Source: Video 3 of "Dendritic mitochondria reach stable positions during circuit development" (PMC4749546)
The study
The authors image mitochondria and calcium in the dendrites of ganglion cells in flat-mounted, intact mouse retina, and ask how development and neuronal activity relate to mitochondrial movement.

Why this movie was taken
It documents the calcium signal alone, untreated and under two drug or ion treatments used in the mitochondria experiments. Ganglion cells at postnatal day 9 (P9) were labelled by gene gun with the calcium indicator GCaMP6 (grey, brighter when calcium rises) and filmed by two-photon microscopy. Three parts, labelled A, B and C in the caption, appear to run one after another, with text cards (the first frame is the card for A). A: a cell with no treatment. B: a cell before and during wash-in of 30 mM potassium solution. C: a cell before and during wash-in of 5 µM DhβE, a nicotinic receptor antagonist (printed '+DhBE'). Recorded at 0.9 Hz, played at 20 frames per second; a clock is printed, probably min:s and probably restarting in each part. Scale bar 5 µm.

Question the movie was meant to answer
What does the calcium signal in the cell body and dendrites do over time without treatment, and does it change with each treatment?

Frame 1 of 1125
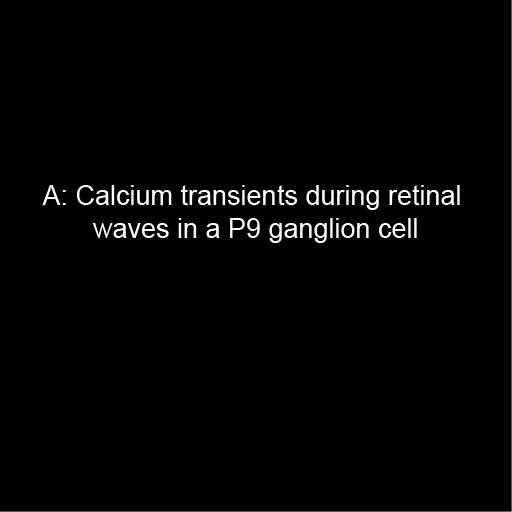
A retinal ganglion cell at P9, before eye opening, collects input on its dendrites and sends spikes down its axon to the brain. From other work, its activity at this age comes mainly from retinal waves: starburst amacrine cells release acetylcholine in bursts that sweep across the retina, nicotinic receptors depolarize the ganglion cells, and calcium enters through voltage-gated channels as they fire. Waves typically pass a given cell every minute or so, and P9 lies close to the switch from cholinergic to glutamatergic drive.

GCaMP6 reports that calcium in the soma and dendrites. At 0.9 Hz it should follow the slow, seconds-long rise and decay of a wave response, but not single spikes. Part A sets the spontaneous pattern. Raised potassium should depolarize the membrane directly, bypassing synapses, whereas DhβE should remove the nicotinic drive, so any remaining transients would point to another source, such as glutamate or incomplete block.

No cell is visible yet, so its calcium state is unknown. The opening card attributes the coming transients to retinal waves, but one sparsely labelled cell cannot itself show a wave travelling between neighbours; that link will rest on timing and on sensitivity to the nicotinic blocker.

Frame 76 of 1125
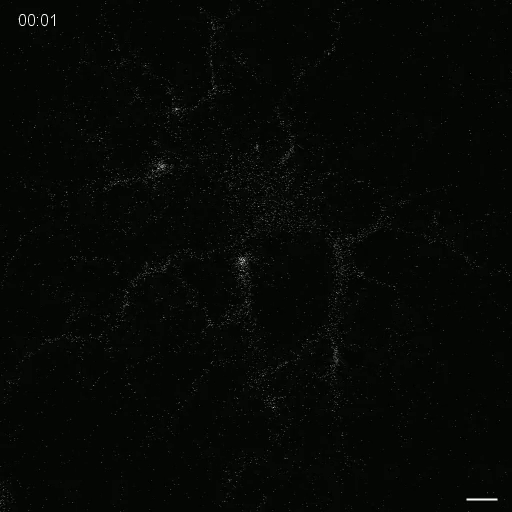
The ganglion cell appears to be at rest between bursts of activity, with low cytosolic calcium. One second into part A, GCaMP6 is so dim that the primary dendrites and their branches show only as sparse speckle, and the diffuse central patch they surround, probably the soma or its edge near the focal plane, is no brighter. In other neurons, pumps and exchangers hold resting calcium near 50–100 nM, where GCaMP6 is mostly unbound and weakly fluorescent. The faint signal therefore suggests that voltage-gated channels are largely closed, although low expression would also make the cell dim.

A few spots along the dendrites are brighter than their surroundings. They could be local calcium entry at synapses, but thicker or better-focused stretches of dendrite are equally likely; only a change over time would tell. No transient has been seen yet, so this frame serves as the provisional baseline.

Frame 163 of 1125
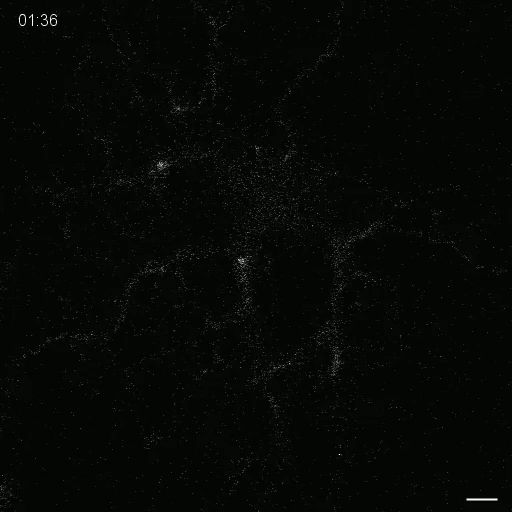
The ganglion cell is spontaneously active from the start: it fires three arbor-wide calcium bursts, at 0:07, 0:25 and 0:36, then rests for about a minute until 1:36. Each time GCaMP6 rises within about 2 s to several times its resting level in every visible dendrite, including fine branches undetectable at rest. It falls to 25–40% of the peak about 2 s later and is near baseline within 5–7 s. Such a fast, shared rise suggests strong depolarization opening voltage-gated channels throughout the arbor, probably a spike burst invading the dendrites together with synaptic input; pumps and exchangers then clear the load.

Each burst is smaller than the one before. Transmitter depletion, receptor desensitization or falling excitability could each do this. A retinal wave would fit as the trigger, but one cell cannot prove it.

The central patch also brightens, so it probably contains the soma, out of focus. The brighter spots on the dendrites keep their place and rise and fall with their branches, which favours fixed structure, such as a thicker stretch, over independent local entry.

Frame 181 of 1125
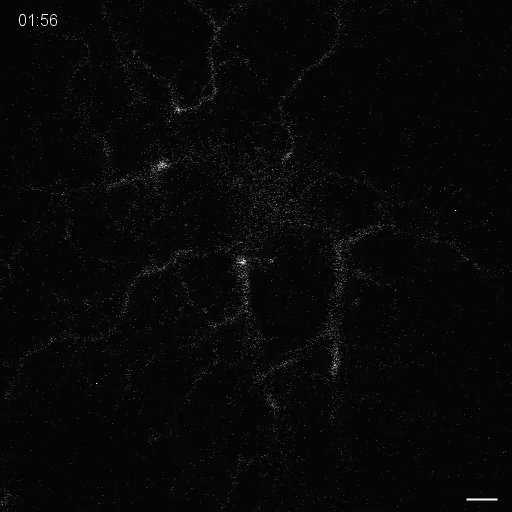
The ganglion cell ends its minute of rest with a second group of bursts: arbor-wide calcium transients peak near 1:38 and, 16 s later, near 1:54. The first comes 62 s after the burst at 0:36. GCaMP6 goes from baseline at 1:36 to bright in all visible dendrites at 1:38, is down to about a quarter at 1:41 and is back at rest by 1:45. The modest shared brightness at 1:56 is the decay of the 1:54 burst, already at about an eighth of a large transient.

The spacing inside a group is thus again between 10 and 20 s, and the pause between groups about a minute. Each load is cleared before the next burst arrives, so the drive comes as repeated bouts rather than one sustained depolarization. From other work, ganglion cells in glutamatergic waves fire several bursts per wave with about 60 s between waves (PMC4861735), but repeated cholinergic drive or this cell's own bursting would look similar here.

The central patch brightens with each burst and fades more slowly than the dendrites, as a larger soma with less membrane per volume would.

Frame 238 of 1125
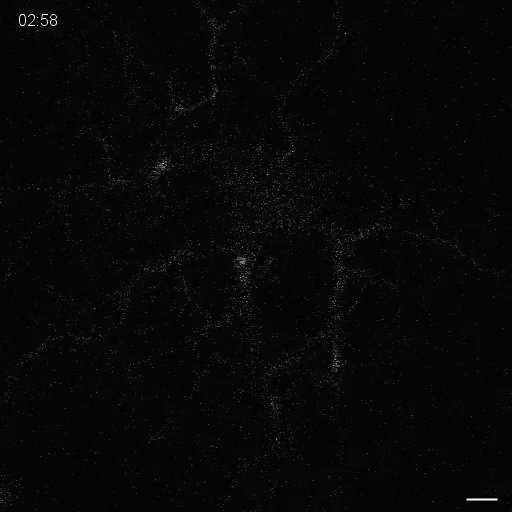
The ganglion cell lets its second group die away in small bursts, pauses for about half a minute, then fires strongly again. A weak calcium rise appears at 2:00, about 6 s after the burst at 1:54, reaching at most a third of a large transient, and a fainter one follows at 2:12. Little happens up to 2:45. At 2:47 GCaMP6 is bright in every visible dendrite, fine side branches included; it is at about a third of that by 2:49 and at baseline by about 2:54, staying there to 2:58.

At 2:00 the dendrites below the central patch are bright while those above it are not, yet by 2:03 the small remainder is shared evenly across the arbor. A cell-wide rise caught midway through a slow line-by-line scan explains this better than a separate local event.

The group shrinks as it goes, like the three bursts at 0:07–0:36, which fits depression of the drive or of the cell's response. The large burst comes 53 s after the one at 1:54. Calcium returns to the same dim level each time, so extrusion clears it without lasting build-up.

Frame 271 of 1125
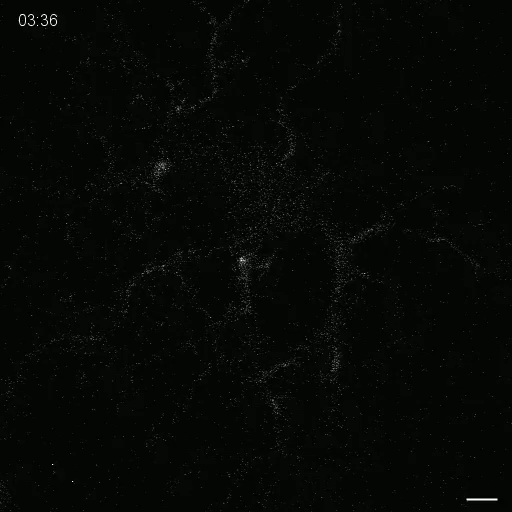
The ganglion cell adds two more calcium rises to the burst at 2:47, a large one near 3:03 and a much weaker one at 3:16–3:18, then goes quiet until 3:36. At 3:03 GCaMP6 is bright in all visible dendrites and it is near baseline by 3:07. The last rise is well under half the size of the others and gone by about 3:22. The three are 13–16 s apart, each cleared before the next.

This is the third group with bursts 10–20 s apart that weakens toward its end, so the pattern probably belongs to the drive or to the cell's recovery rather than to chance. In other work, starburst cells give mostly single depolarizations during cholinergic waves but often double ones at P8–P14, when glutamate drives them (PMC7759856). Bipolar-cell glutamate could therefore contribute, though intrinsic bursting is not excluded.

In the weak event, dendrites below the central patch are brighter at 3:16 and those above it at 3:18. A scan catching the onset midway would produce this order, as at 2:00.

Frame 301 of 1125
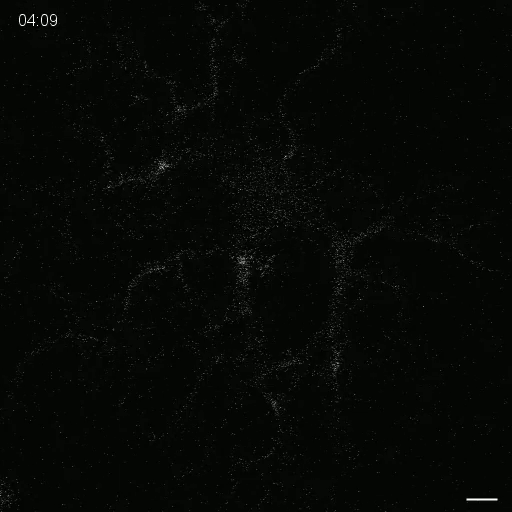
The ganglion cell fires another strong arbor-wide burst at 3:38, then rests to 4:09. GCaMP6 goes from baseline at 3:36 to bright in every visible dendrite and fine branch at 3:38, falls to about a fifth at 3:40 and is at rest by about 3:45. The burst follows the weak one at 3:16–3:18 by about 20 s, and it is almost as large as the first of that series, so the decline across a group does not continue into this one. Either the circuit recovered within 20 s, or a new wave recruited the cell.

The half minute of quiet afterwards is firm, because a transient lasting 4 s or more would have been seen. In other work, a slow afterhyperpolarization of starburst cells sets the interval between cholinergic waves (PMC4256014); recovery of such a circuit, or reduced excitability of this cell, could explain the pause. The unchanged dim level again shows no lasting calcium build-up.

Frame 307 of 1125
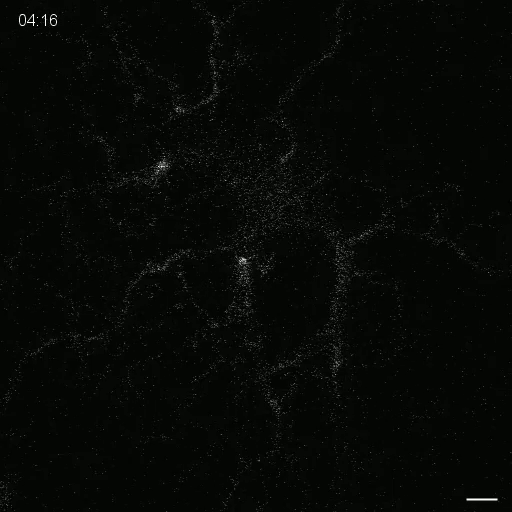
The ganglion cell ends a pause of 33 s with a strong arbor-wide burst. GCaMP6 goes from baseline at 4:09 to bright in every visible dendrite by 4:11, is at roughly half by 4:14 and only slightly above rest at 4:16. The rise within about 2 s fits near-synchronous opening of voltage-gated channels; the decay reflects pumping and exchange plus the indicator's own slow release of calcium.

Fine branches fall a little faster than thick ones, to about 50% against 60% at 4:14. Thin branches have more membrane per volume and so probably clear calcium faster. The central patch falls more slowly than either, still at about 30% of its rise at 4:16 when dendrites are near 10%, which supports a slower somatic signal.

The dendrites above the patch barely fade between 4:11 and 4:14 while those below it fade strongly. This again fits a slow scan catching the onset partway through rather than different clearance in the two halves.

Pauses between bursts or groups so far range from 33 to 62 s.

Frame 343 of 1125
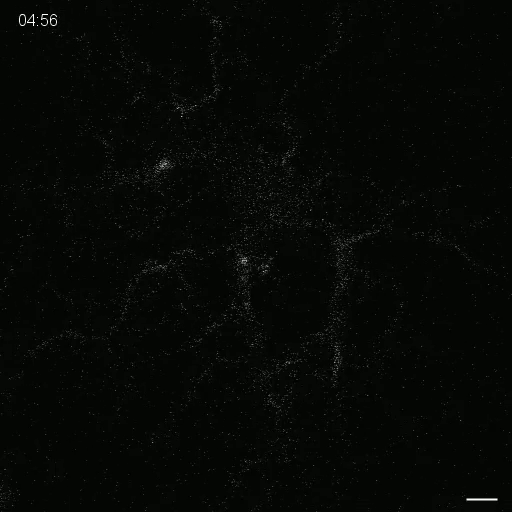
The ganglion cell clears the rest of the 4:11 calcium load and then stays at rest through 4:56. GCaMP6 is back at baseline by about 4:18, so the full decay takes some 7 s, and neither the dendrites nor the central patch keep any raised level.

No follow-up burst appears at the 10–20 s spacing seen in the earlier groups, and even a weak rise like that at 2:00 would have shown. The cell's drive therefore comes sometimes as a group and sometimes as a single burst. That modestly weakens the idea that clustering by itself marks glutamatergic waves; a mixed or variable circuit drive remains plausible at P9. The silence has lasted 45 s since the peak, within the range of the earlier pauses.

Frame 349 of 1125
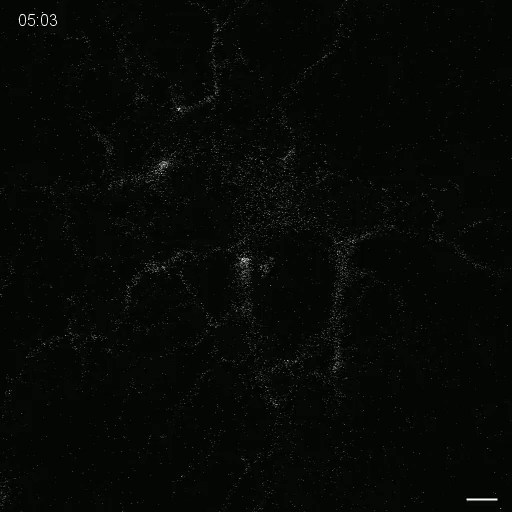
The ganglion cell fires again about 47 s after its last burst, so activity still recurs after pauses of about a minute or less, as retinal waves could produce. Dendritic GCaMP6 rises from baseline at 4:56 to clearly raised by 4:58, stays so at 5:00 and is only slightly above rest by 5:03. This burst is weaker than the one at 4:11.

Dendrites below the central patch are brightest at 4:58, those above it at 5:00. A wave front could excite one side first, but at the 150–200 µm/s reported for glutamatergic waves (PMC4861735) it would cross this roughly 80 µm field in about half a second. The same order, lower dendrites first, appeared at 2:00, 3:16 and 4:11, whereas waves would be expected to arrive from varying directions. A slow line-by-line scan catching each onset midway is therefore the better explanation.

The central patch is about equally bright at 4:58 and 5:00 and still slightly raised at 5:03, when the dendrites are almost at rest, in keeping with slower calcium clearance in the soma.

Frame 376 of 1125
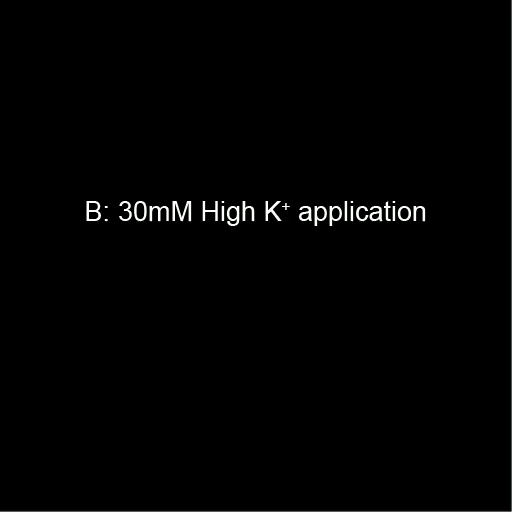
The ganglion cell ends part A at rest: the small residue at 5:03 is gone by about 5:05, and no further burst appears through 5:27. Untreated, this cell fired ten large arbor-wide bursts in about five and a half minutes, with at least two weaker ones (2:00 and 3:16–3:18). The early ones came in groups 10–20 s apart that tended to weaken, and pauses lasted 33–62 s. Each load was cleared within about 7 s and without lasting build-up. That fits recurring wave-like input, but is not proof of it.

Part B now tests direct depolarization, probably in another cell. Raising external potassium to 30 mM should shift its equilibrium potential to roughly −40 mV, a textbook estimate. Sodium channels would then largely inactivate after initial firing, while slowly inactivating calcium channels could keep admitting calcium. I would expect a sustained rise in place of discrete transients, perhaps sagging as channels inactivate; nothing of that response is visible yet.

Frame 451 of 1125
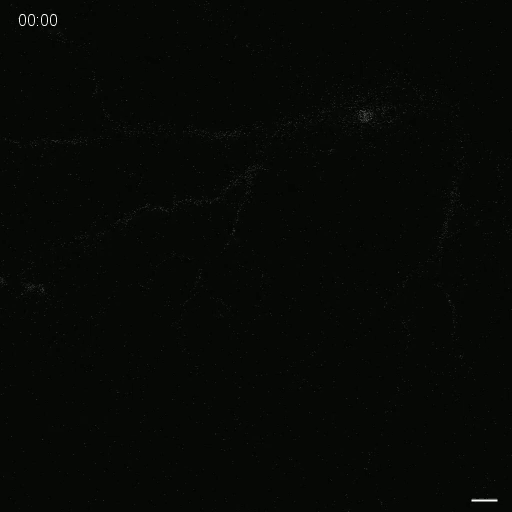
Part B opens on a ganglion cell at rest, before any potassium label appears. At 0:00 GCaMP6 shows the dendrites only as faint speckle, much as between bursts in part A, so cytosolic calcium is probably low and few voltage-gated channels open. The dendrites are laid out differently from those in part A, which means another cell or at least another field, so this cell must serve as its own control.

The brightest point is a compact spot about 3 µm across within a faint haze, where the upper dendrite leads. It is too small for a whole ganglion cell soma. It could be a primary dendrite descending toward a soma outside the focal plane, or a local store of indicator or calcium; only its behaviour during a transient can separate these.

One quiet moment cannot show whether this cell receives wave-like drive. Spontaneous transients before wash-in would show that its calcium entry and clearance work normally, giving a reference for the potassium response.

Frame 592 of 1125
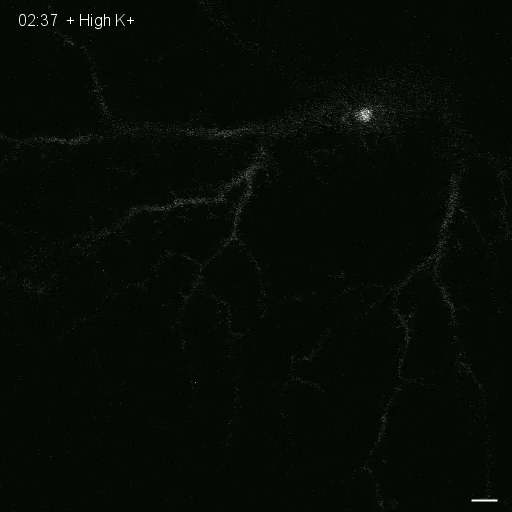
The ganglion cell first shows its own spontaneous activity, then takes up calcium on a different time course as potassium arrives. Three brief arbor-wide transients come at 0:06, 0:31 and 0:57, about 25 s apart, each lighting fine branches and falling back within about 2–5 s. Calcium entry and clearance therefore work normally in this cell before treatment. No further burst appears from 1:02 to about 2:10.

From about 2:15, some seconds before the potassium label comes on near 2:24, GCaMP6 climbs steadily through all dendrites, and by 2:37 it already exceeds the largest spontaneous transient. The gradual, cell-wide climb over some 20 s fits potassium reaching the tissue and depolarizing the membrane until voltage-gated calcium channels open along every branch; the label may lag the true arrival. Potassium could also excite presynaptic cells and add transmitter-driven input.

The compact spot and its haze brighten with the dendrites both in the 0:57 burst and now. This favours a process turning through the focal plane, probably near an out-of-focus soma, over an inert deposit of indicator.

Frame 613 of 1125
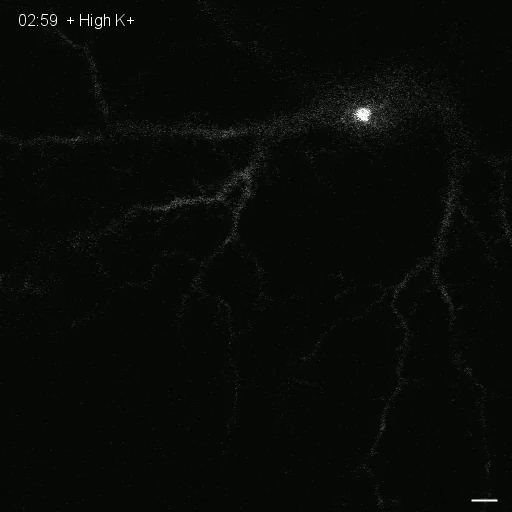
The ganglion cell builds a prolonged calcium rise under high potassium, then begins to clear it. Dendritic GCaMP6 more than doubles from 2:37 to a peak at about 2:46–2:50, several times the largest spontaneous transient, then falls by 2:59. The finest lower branches are then back near their 2:37 level, while thick dendrites are still somewhat above it. Counted from the start of the climb, the elevation has lasted over 40 s, against the few seconds of this cell's own bursts, so depolarization by potassium is the likely cause.

The rise is not smooth: the dendrites are bright at 2:42, dimmer at 2:44 and brightest at 2:46. Bursts of firing on top of the depolarization could do this, though brief tissue movement is possible.

The fall while potassium is presumably still present probably reflects calcium-channel inactivation, perhaps with spiking failing as sodium channels inactivate, so that extrusion overtakes entry.

The spot and its haze follow but remain well above their 2:37 level at 2:59. If the spot joins an out-of-focus soma, that larger volume would clear calcium more slowly. The spot is too bright at its peak for its true size to be read.

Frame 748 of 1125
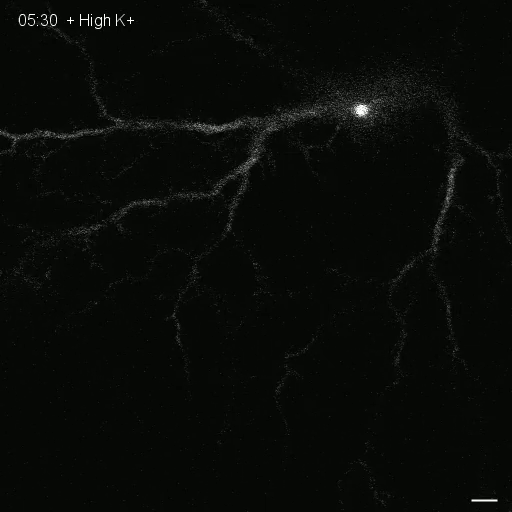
The ganglion cell stays calcium-loaded for minutes under high potassium, sagging to a lower level without returning to rest. GCaMP6 falls through 3:46, when lower branches hold about a quarter of their peak yet remain roughly three times their resting level, and the compact spot settles near half its peak, some four times rest. Both are still raised at 5:30. This fits calcium-channel inactivation letting extrusion gain ground, while slowly or incompletely inactivating channels keep admitting calcium into a depolarized cell.

Between 3:46 and 3:50 the thick upper dendrites double in brightness and sharpen while the field shifts and the lower branches and spot barely change. That step is a focal shift, perhaps from tissue swelling, and the blur just before it exaggerates the low point.

The upper dendrites then climb further, most clearly after 4:46, with slow swings. Lower branches rise only modestly and unevenly and the spot stays almost flat, so most of this later brightening is probably focus or tilt, though some renewed calcium rise is possible. No brief transients like those before wash-in return.

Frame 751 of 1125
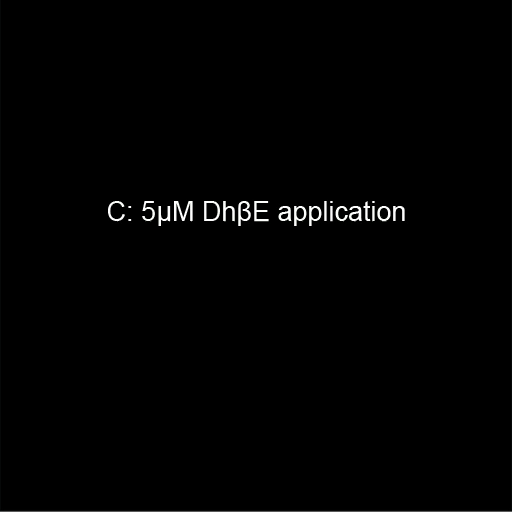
The ganglion cell in part B was last seen at 5:30 still loaded with calcium: GCaMP6 remained above its pre-potassium level in thick dendrites and many fine branches. Entry and extrusion therefore had not settled back to rest more than three minutes after the climb began. With no washout shown, continuing channel entry cannot be separated from failing clearance, nor can recovery be judged.

Part C turns from forcing the membrane to removing a synaptic drive. DhβE competes with acetylcholine, mainly at β2-containing nicotinic receptors, which in other work carry cholinergic waves both between starburst cells and onto ganglion cells. If that drive dominates at P9, arbor-wide transients should become rare or stop while resting calcium stays low. Persistent transients would suggest glutamatergic drive or incomplete block. Since the untreated cell of part A paused for up to about a minute, a short silence would mean little, and several transients before wash-in would make the best control. No cell is visible yet.

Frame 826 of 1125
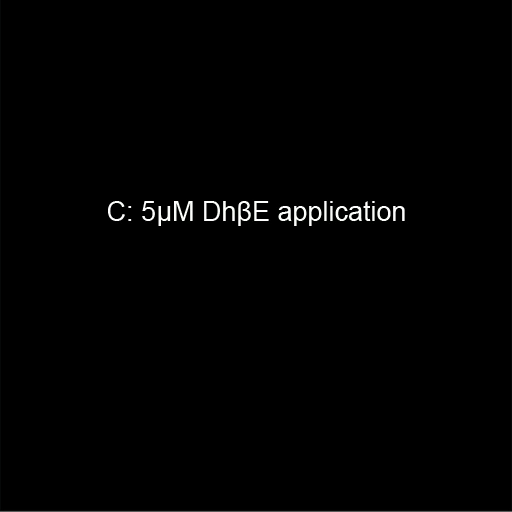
No ganglion cell has appeared yet in part C: the DhβE card fills this interval, so it says nothing about the cell's calcium or its nicotinic drive.

At most about five and a half minutes of recording can follow, if the remaining frames run at 0.9 Hz without repeats. If this cell bursts as often as the part A cell, roughly twice a minute on average, about a dozen transients would fit, divided between the periods before and during wash-in. A loss of transients would be convincing if at least one or two come first and the silence then clearly outlasts the 33–62 s pauses seen without treatment. The drug also needs time to diffuse into the inner plexiform layer, where starburst cells contact ganglion cell dendrites, so a burst soon after the label appears would not by itself show nicotinic-independent drive.

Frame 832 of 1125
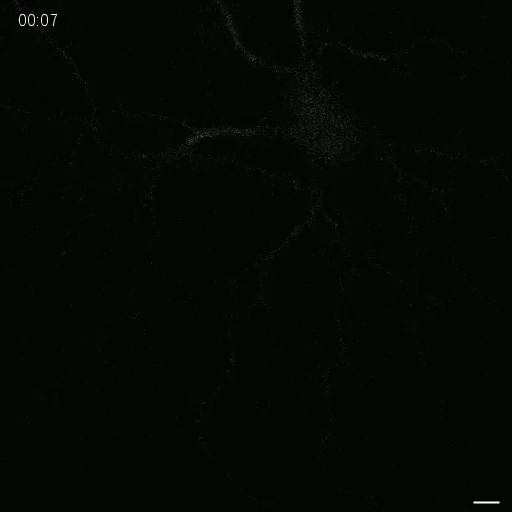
The ganglion cell in part C fires an arbor-wide calcium transient before any DhβE label appears, so it is spontaneously active and can serve as its own control. Dendritic GCaMP6 is near baseline at 0:01, bright in thick and fine branches by 0:03, reduced at 0:05 and only slightly above rest at 0:07. As in part A, the rapid shared rise suggests strong depolarization, probably synaptic drive plus spikes, opening voltage-gated channels throughout the arbor; pumps and exchangers then clear the load.

Fine distal branches fade most by 0:05 while the thick proximal dendrite stays bright, again fitting faster clearance where membrane area per volume is high. Primary dendrites converge on a diffuse patch of about 14 µm, a plausible soma slightly out of focus; it brightens only weakly and seems to fade later than the dendrites.

One transient establishes neither this cell's rhythm nor its nicotinic dependence; more are needed before wash-in.

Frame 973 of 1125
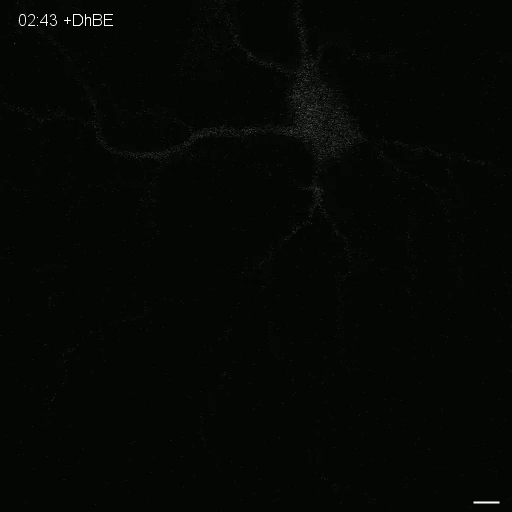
The ganglion cell fires a second strong arbor-wide burst at 0:45, then none once the DhβE label comes on at about 0:56. Calcium had returned to baseline by about 0:09 and stayed there until the burst, which came 42 s after the first; the primary dendrites again light up strongly and are near rest by 0:47–0:49. From 0:56 to 2:43 no shared rise appears, and even one a tenth the size of these bursts would have stood out. The silence since 0:45 has lasted almost two minutes, longer than this cell's one interval and longer than any pause in the untreated cell of part A. That fits loss of the nicotinic drive, by which starburst cells would depolarize the ganglion cell.

The soma and thick proximal dendrites look brighter from 0:58 on and the soma brightens gradually further, yet fine distal branches fade while the primary dendrite leading down from the soma comes into view. A cell-wide calcium rise should brighten all of them, so a focal shift toward the soma is the likelier cause. Its sharper outline confirms that the central patch is the soma. Resting calcium before and during the drug cannot be compared directly.

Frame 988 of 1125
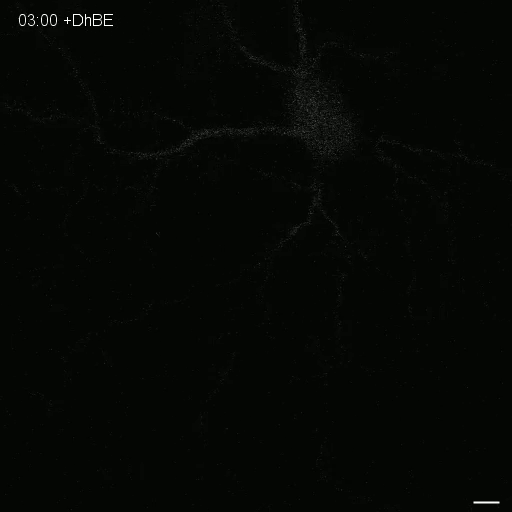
The ganglion cell stays without an arbor-wide calcium burst under DhβE from 2:43 to 3:00. It has now been silent for about two and a quarter minutes since 0:45, more than three times its earlier 42 s interval and about twice the longest pause of the untreated cell in part A. An ordinary gap between bursts is therefore becoming an unlikely explanation, and blocked nicotinic drive fits well.

The soma brightens by about a third to 2:56 and is dimmer again by 3:00, but this is unlikely to be a calcium event. The dendrites do the opposite, dimming slightly as the soma brightens and recovering as it dims, with its outline blurring and fine branches below showing better. Tissue moving through the focal plane explains this mixture and supports the earlier reading that focus, more than resting calcium, sets the soma's brightness here.

